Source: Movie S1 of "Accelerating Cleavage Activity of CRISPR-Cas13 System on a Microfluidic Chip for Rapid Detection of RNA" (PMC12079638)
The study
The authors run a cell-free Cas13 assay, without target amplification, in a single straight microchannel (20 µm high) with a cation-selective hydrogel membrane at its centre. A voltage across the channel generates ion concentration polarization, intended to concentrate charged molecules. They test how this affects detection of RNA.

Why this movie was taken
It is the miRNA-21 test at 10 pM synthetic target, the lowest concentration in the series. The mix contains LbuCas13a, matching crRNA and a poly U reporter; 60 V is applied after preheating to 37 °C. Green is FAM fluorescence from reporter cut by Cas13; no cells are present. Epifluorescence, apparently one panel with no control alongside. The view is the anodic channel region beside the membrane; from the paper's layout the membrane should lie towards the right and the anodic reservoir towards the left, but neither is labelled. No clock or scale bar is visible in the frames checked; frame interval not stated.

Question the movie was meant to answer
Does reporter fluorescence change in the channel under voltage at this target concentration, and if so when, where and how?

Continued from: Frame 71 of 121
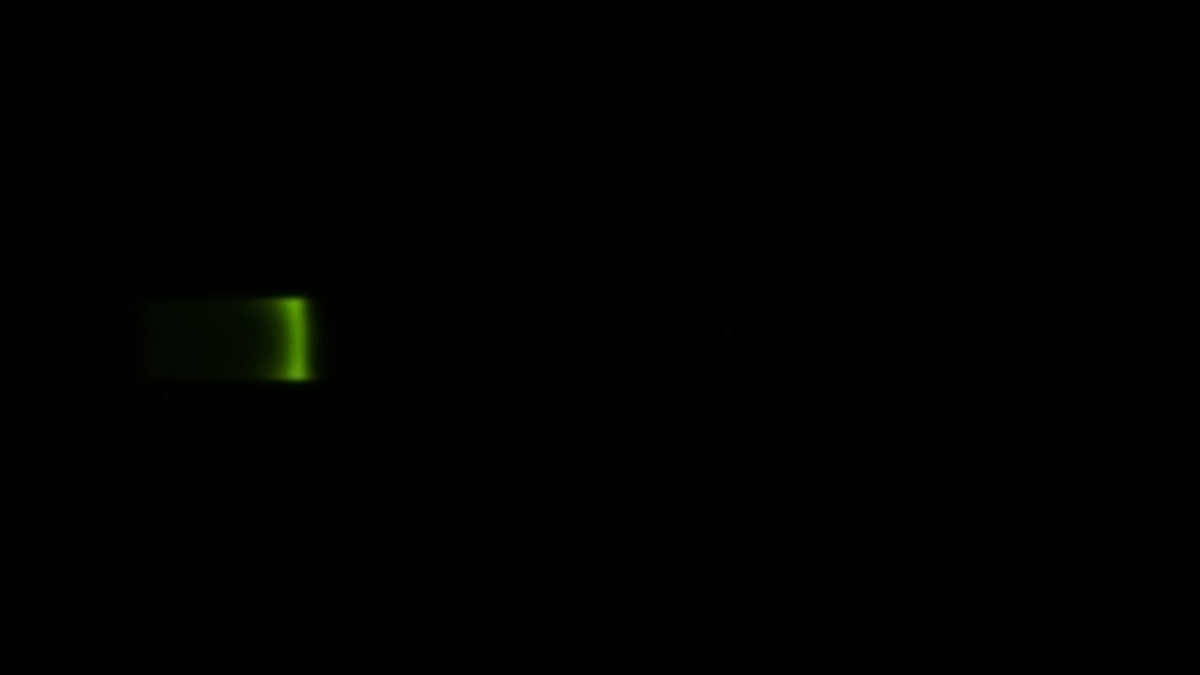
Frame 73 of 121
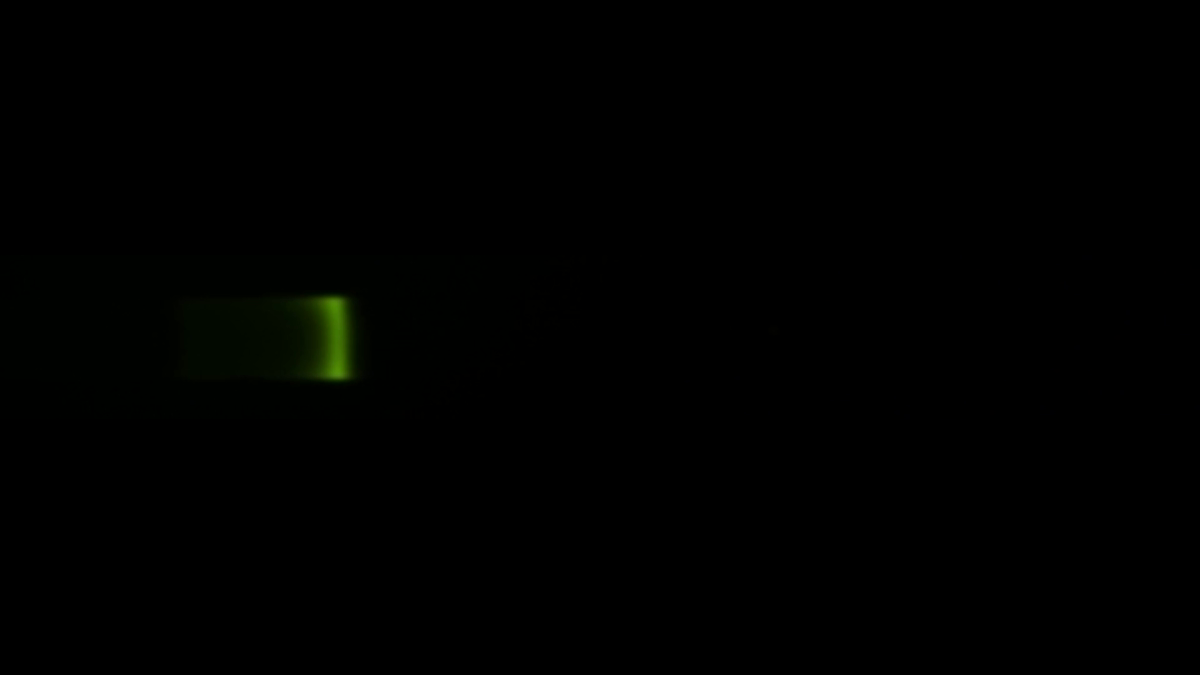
The depletion front is probably still creeping toward the anodic reservoir, so the stacked anions have nearly, but not fully, reached balance. The FAM plug again runs toward the membrane with the stage, yet lags the faint speck by about a third of a hundredth of the view. A similar lag in the same direction over successive intervals makes real creep more likely, at roughly an eighth of the early speed per frame. The edge of the haze advances about three times as far, so FAM continues to spread ahead of the plug.

The plug keeps its sharp membrane-side edge, bright wall-side ends and wall-led shoulder, so the field still holds the anions and recirculation probably continues. Its FAM falls by nearly a tenth in two steps, too quickly to look like a change of chemistry in a plug that is otherwise unaltered. The stage is carrying it toward the end of the view where it was faint early on, so uneven illumination probably accounts for much of the dip, with spreading or bleaching as alternatives. Slow Cas13 cutting would be hidden under it.

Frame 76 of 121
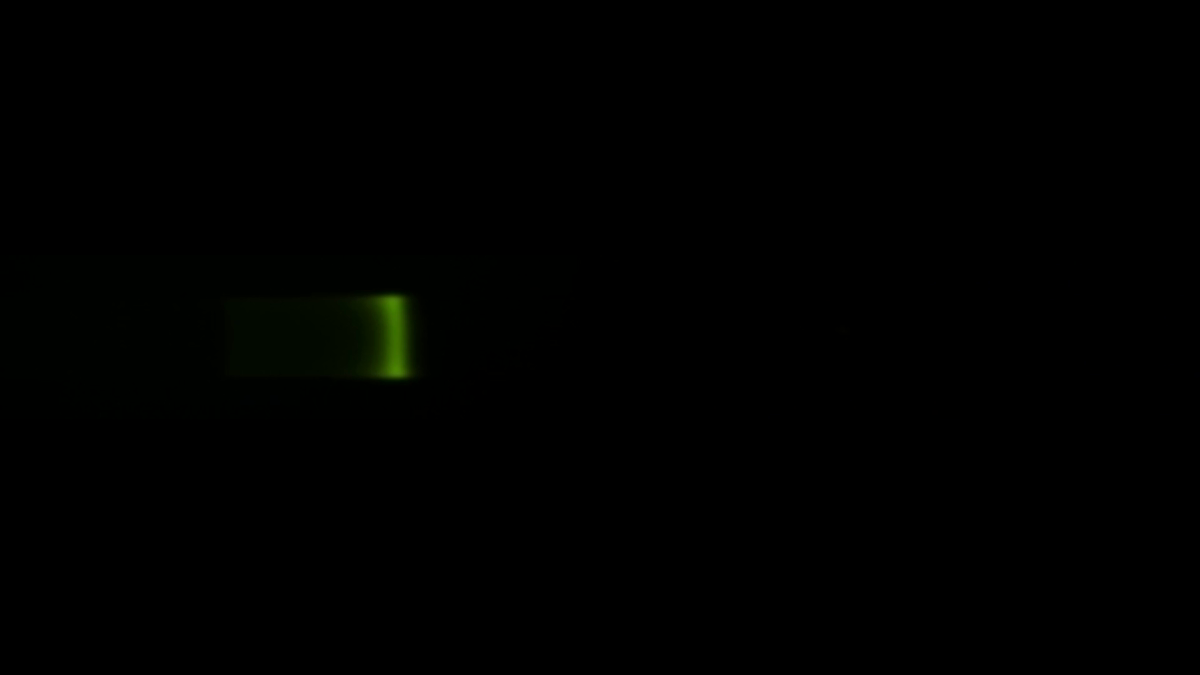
The depletion front is still creeping toward the anodic reservoir, now slightly faster. Stage motion still carries the FAM plug toward the membrane, but the plug lags the faint speck by about a hundredth of the view over three steps, or roughly a fifth of the early speed per frame. This repeated and slightly larger lag favours continuing advance over a front winding down to a stop. The edge of the haze ahead again gains more than the plug, widening the dim FAM zone between them.

The plug keeps its sharp membrane-side edge and wall-led shoulder, with little detectable FAM behind, so the field still retains the anions and recirculation probably persists. Its FAM falls by a further 6 or 7%, with no sign of wholesale spreading. As before, the dimming goes with the plug's passage across the view, so uneven illumination is the likeliest cause, though bleaching or slight dilution could add to it. I see no net gain in cleaved reporter here, but cannot conclude that cleavage has stopped.

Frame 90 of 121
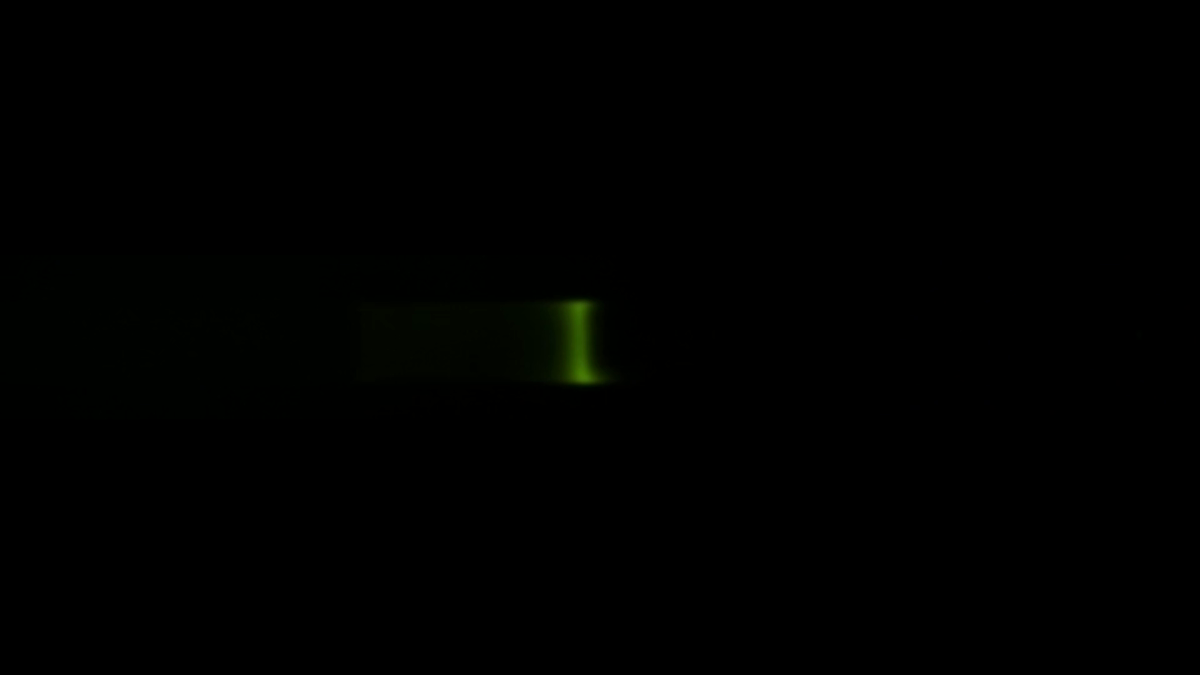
The anion front is picking up speed again rather than settling at a balance point. Measured against the faint speck, the FAM plug advances nearly one and a half channel widths toward the anodic reservoir, its speed rising from under a third to about two-thirds of the early pace. The stage carries plug and speck toward the membrane until the second-to-last frame, then stops; with the speck at rest, the last step toward the reservoir is real movement. Rising resistance alone cannot explain a front that speeds up, so current or electroosmotic flow has probably changed.

The plug's ends now trail toward the membrane, one wall much further than the other, and its shoulder shrinks. Electroosmosis has probably regained strength along that wall, perhaps because the depletion zone or wall charge is uneven. The haze's edge pulls further away, widening the dim zone ahead by about a third.

FAM falls by nearly a fifth while the stage moves the plug across the view, then recovers slightly as soon as the plug heads back. The fall is therefore probably uneven illumination, which hides rather than disproves continuing Cas13 cleavage.

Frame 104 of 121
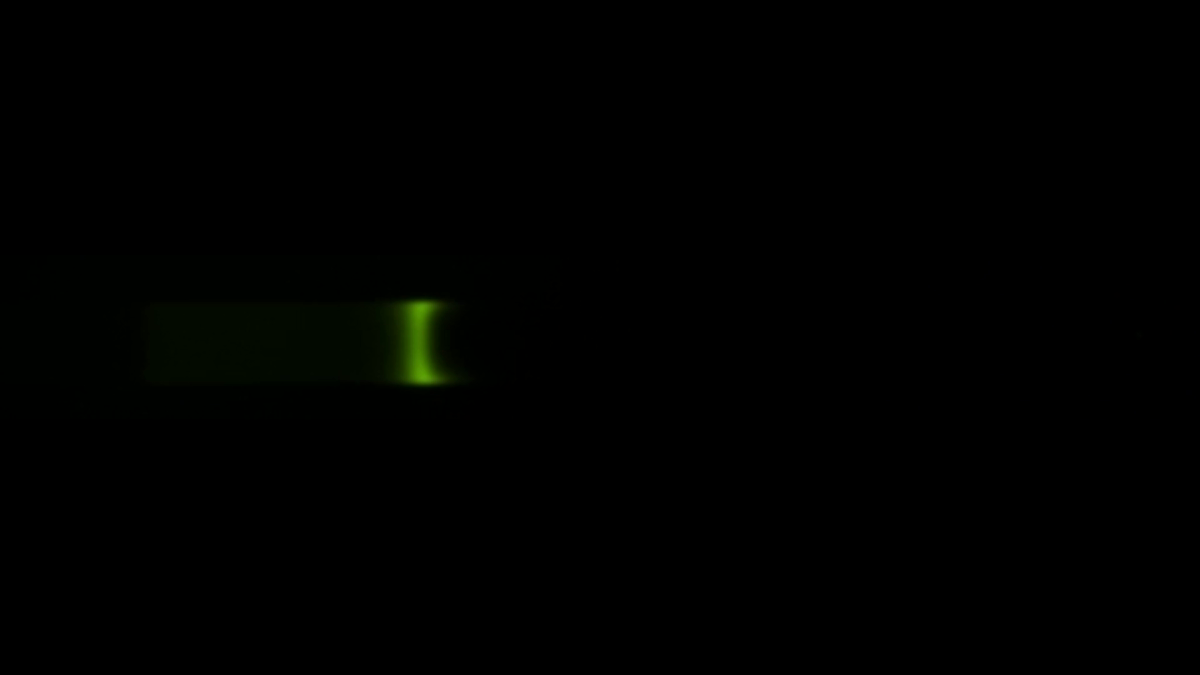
The depletion front advances steadily. The FAM plug moves two channel widths toward the anodic reservoir, at roughly two-thirds of its early speed per frame, while the faint speck in the channel far behind it stays still. The stage is therefore at rest and the anions themselves are moving.

The haze ahead spans the channel and ends abruptly; that edge runs ahead faster than the plug, stretching the gap by about a quarter. Since both move past a stationary channel, the edge is a travelling front rather than a channel feature, perhaps of cleaved fragments or leaked reporter with a higher mobility.

Plug FAM rises by about half, partly because it is returning to a brighter part of the view. Compared with frame 77, when the plug lay at the same place, it now carries about a fifth more, so FAM did accumulate through the apparent dip. Renewed sweeping or Cas13 cleavage could each supply that, and the gain alone does not favour cleavage. The shoulder regrows, and both wall-side ends now trail toward the membrane, so electroosmosis with central backflow probably acts along both walls.

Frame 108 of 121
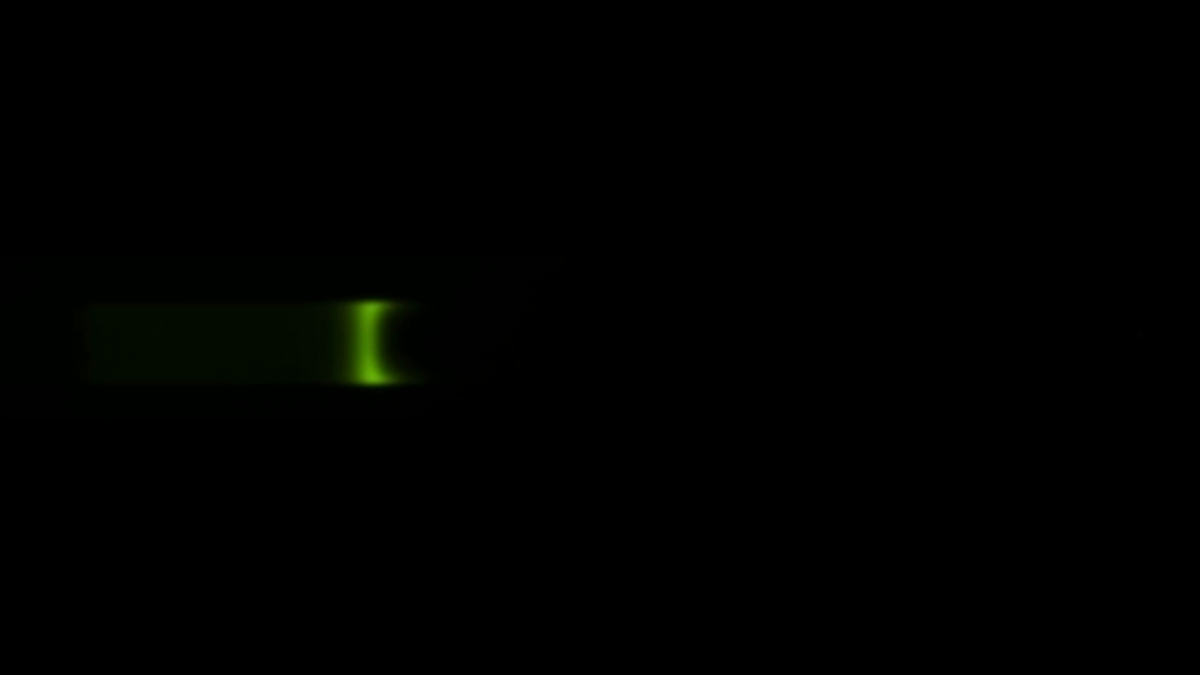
The depletion front is still pushing the stacked anions toward the anodic reservoir. The FAM plug moves about two-thirds of a channel width in four nearly equal steps, slightly faster than in the last interval, and the faint speck behind it remains still, so the advance is real and there is no sign of a balance point.

The haze's far edge again outruns the plug, by about a fifth, so the gap keeps growing. That edge stays abrupt and spans the channel, which fits poorly with fragments dispersing freely by diffusion. A front of faster anions kept sharp by a step in the field is more likely, with the plug behind it holding slower or more strongly trapped molecules.

The plug keeps its bow, trailing wall ends and dark membrane-side channel, so retention and recirculation probably persist. Its FAM rises by just under a tenth, mainly at one wall. Continued delivery, slow Cas13 cleavage and slightly brighter illumination could share in that.

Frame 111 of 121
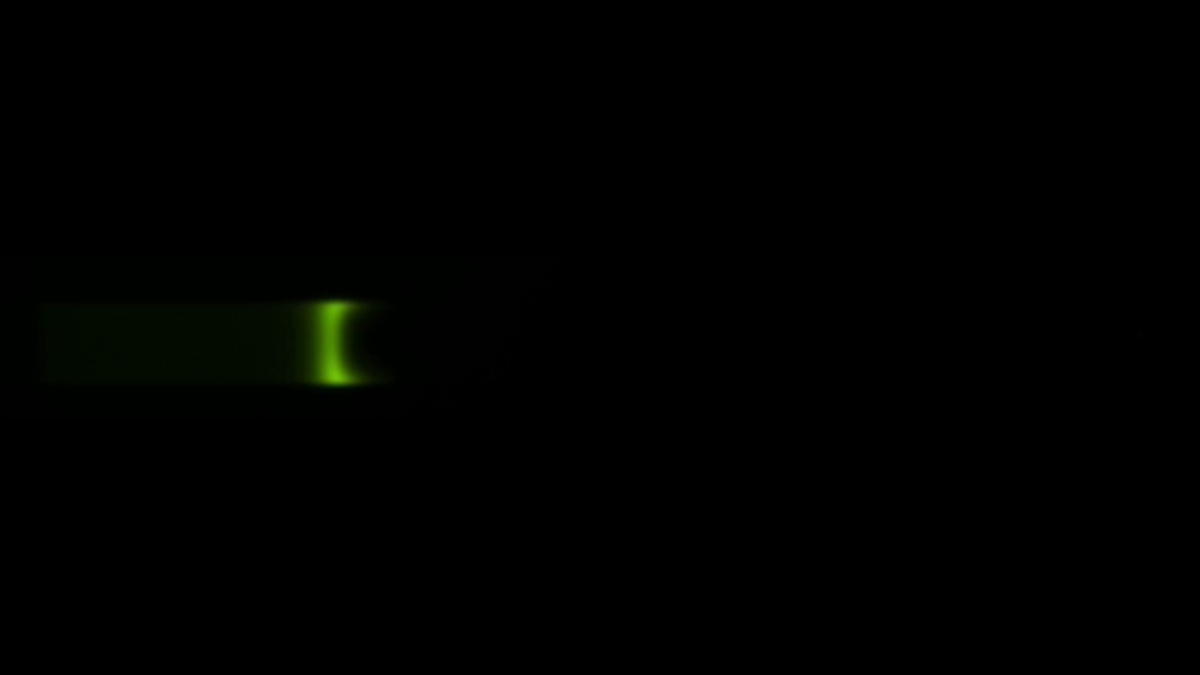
The depletion front keeps advancing with its stacked anions. The FAM plug moves nearly half a channel width toward the anodic reservoir, with its middle step about a third shorter than the other two, while the faint speck behind it does not move. Stage movement is therefore excluded; an uneven frame interval or a brief fall in current could shorten one step. The haze's far edge outruns the plug by only about a tenth, near measuring error, before reaching the limit of the view.

The plug keeps its bow, trailing wall ends and dark membrane-side channel, so retention and recirculation probably persist. Its FAM rises by about a tenth in three steps, at the centre as well as both walls and most at one wall. The plug has changed place only slightly, so illumination is unlikely to explain all of it. Faster delivery through recirculation or Cas13 cleavage within the plug could each do so, and neither is identified by this movie.

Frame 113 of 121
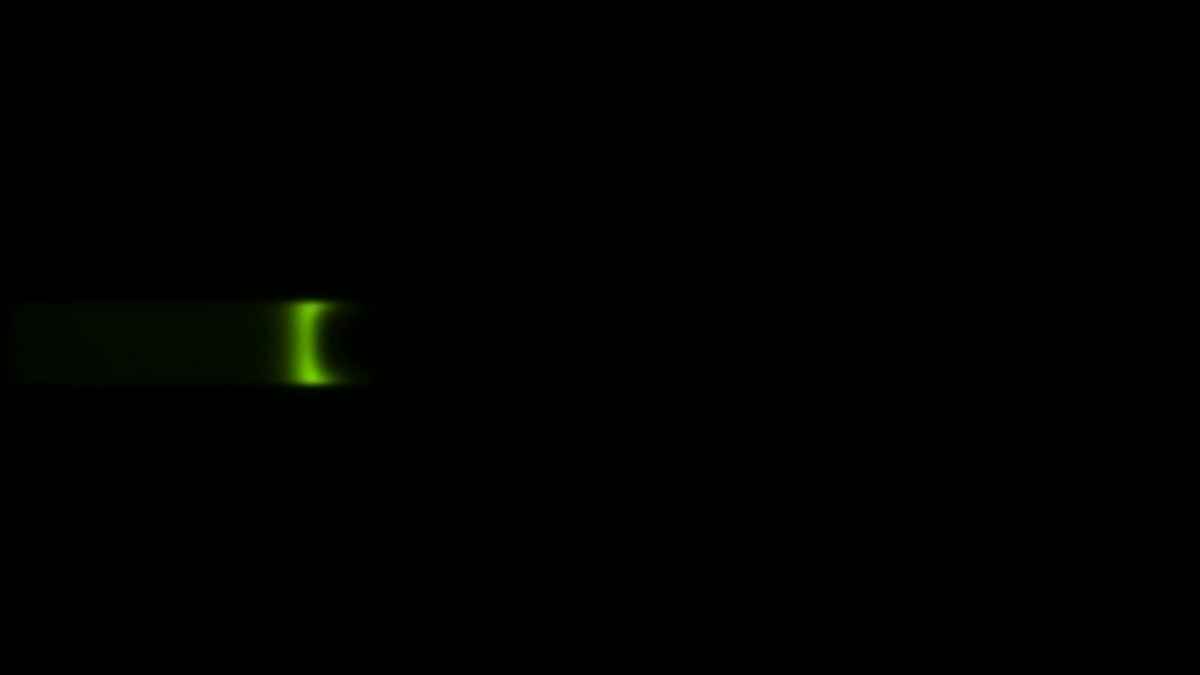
The plug of stacked anions still holds together at the advancing depletion front. It moves about a third of a channel width toward the anodic reservoir in two steps, close to its recent pace and without the short step seen in the last interval. The faint speck in the channel behind stays still, so this is real growth of the ion-poor zone.

The edge of the haze has now left the view, so dim FAM fills the visible channel ahead, while the membrane side stays dark. Because that haze arrived behind a front moving outward from the plug, it is probably FAM-bearing anions spreading ahead rather than the unreacted solution that feeds the plug. Its near-constant level gives no sign of rapid bulk cleavage by Cas13.

The plug keeps its bow and trailing wall ends, so recirculation probably continues. Its FAM rises by 7 or 8% across the whole channel width. That is a real if modest gain, but it cannot distinguish continued Cas13 cutting from continued delivery.

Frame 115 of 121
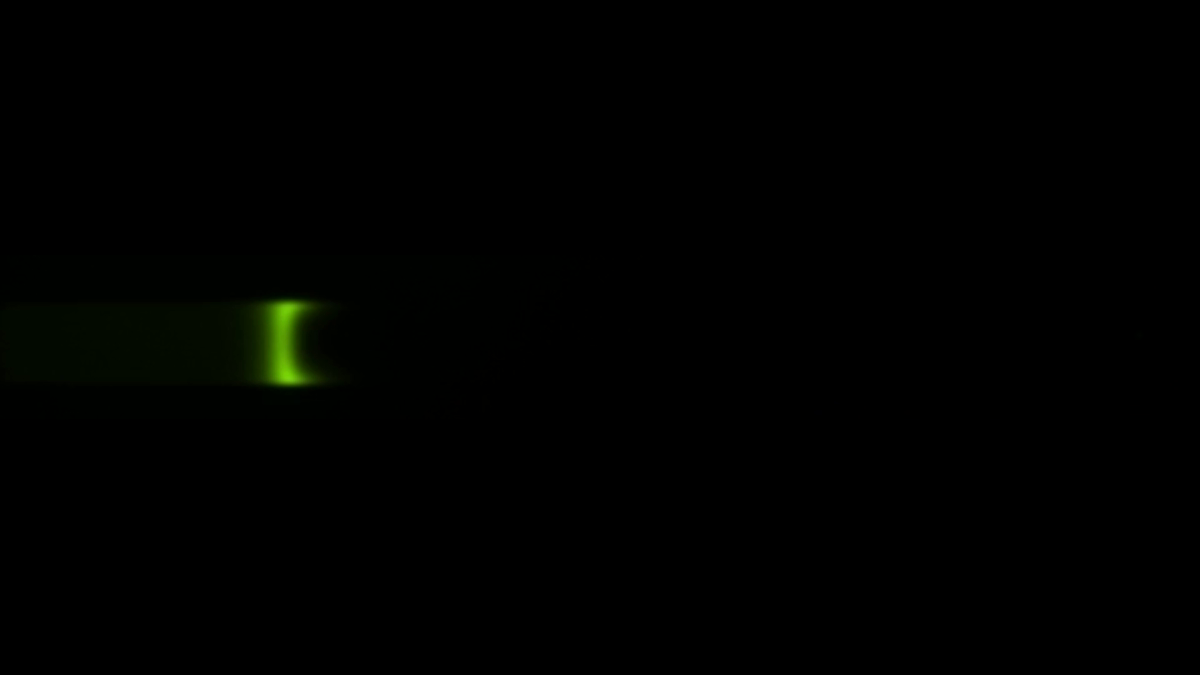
The depletion front still holds the stacked anions in a narrow plug and carries it slowly toward the anodic reservoir. The FAM plug shifts a little under a third of a channel width in two steps, the first roughly a quarter shorter than the second. This unevenness echoes the short step a few frames ago and goes against a steadily slowing front. The speck behind stays still, so the stage is not responsible; irregular frame timing or a fluctuating current could be.

The plug keeps its bow, bright trailing wall ends and soft reservoir-side shoulder, so the balance of field, electroosmosis and backflow probably has not changed.

FAM in the plug rises by 6 or 7%, at the centre and both walls alike, while the haze ahead hardly changes. The gain is therefore local to the plug. It fits continued delivery or continuing Cas13 cutting equally well, and shows neither a burst nor visible bulk cleavage upstream.

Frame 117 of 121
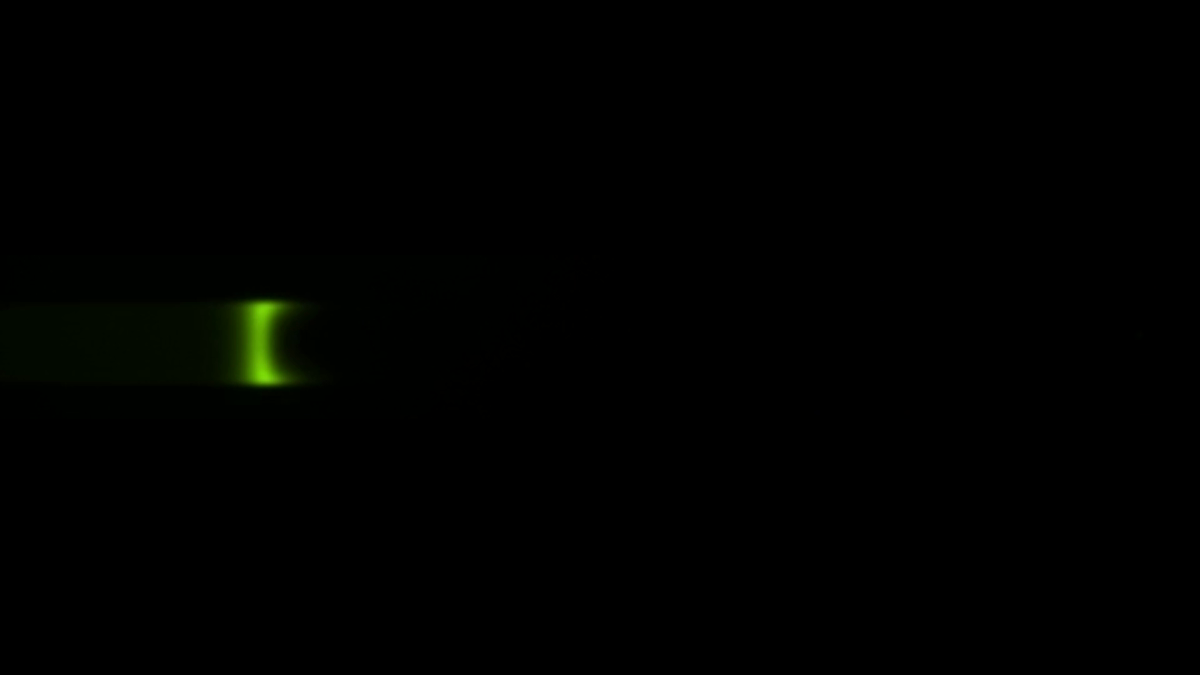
The depletion front still carries its stacked anions as one narrow plug, and the balance of forces around them looks unchanged. The FAM plug shifts a little under a third of a channel width toward the anodic reservoir, with the second step over a quarter shorter than the first, the reverse of the last interval. Short steps now recur every three or four frames without any accompanying change in the plug's shape, so irregular frame timing is a likelier cause than the fluctuating current I had also considered. Average pace is nearly the same and the speck behind stays still, so the front is truly growing.

The plug keeps its bow, bright wall-side ends and soft reservoir-side shoulder, and hardly any FAM appears behind it, so retention and recirculation probably continue. Its FAM rises by about 4%, less than in recent intervals, and the haze ahead is steady. Delivery and any remaining Cas13 cleavage are therefore slowing, or are increasingly offset by dispersal and bleaching.

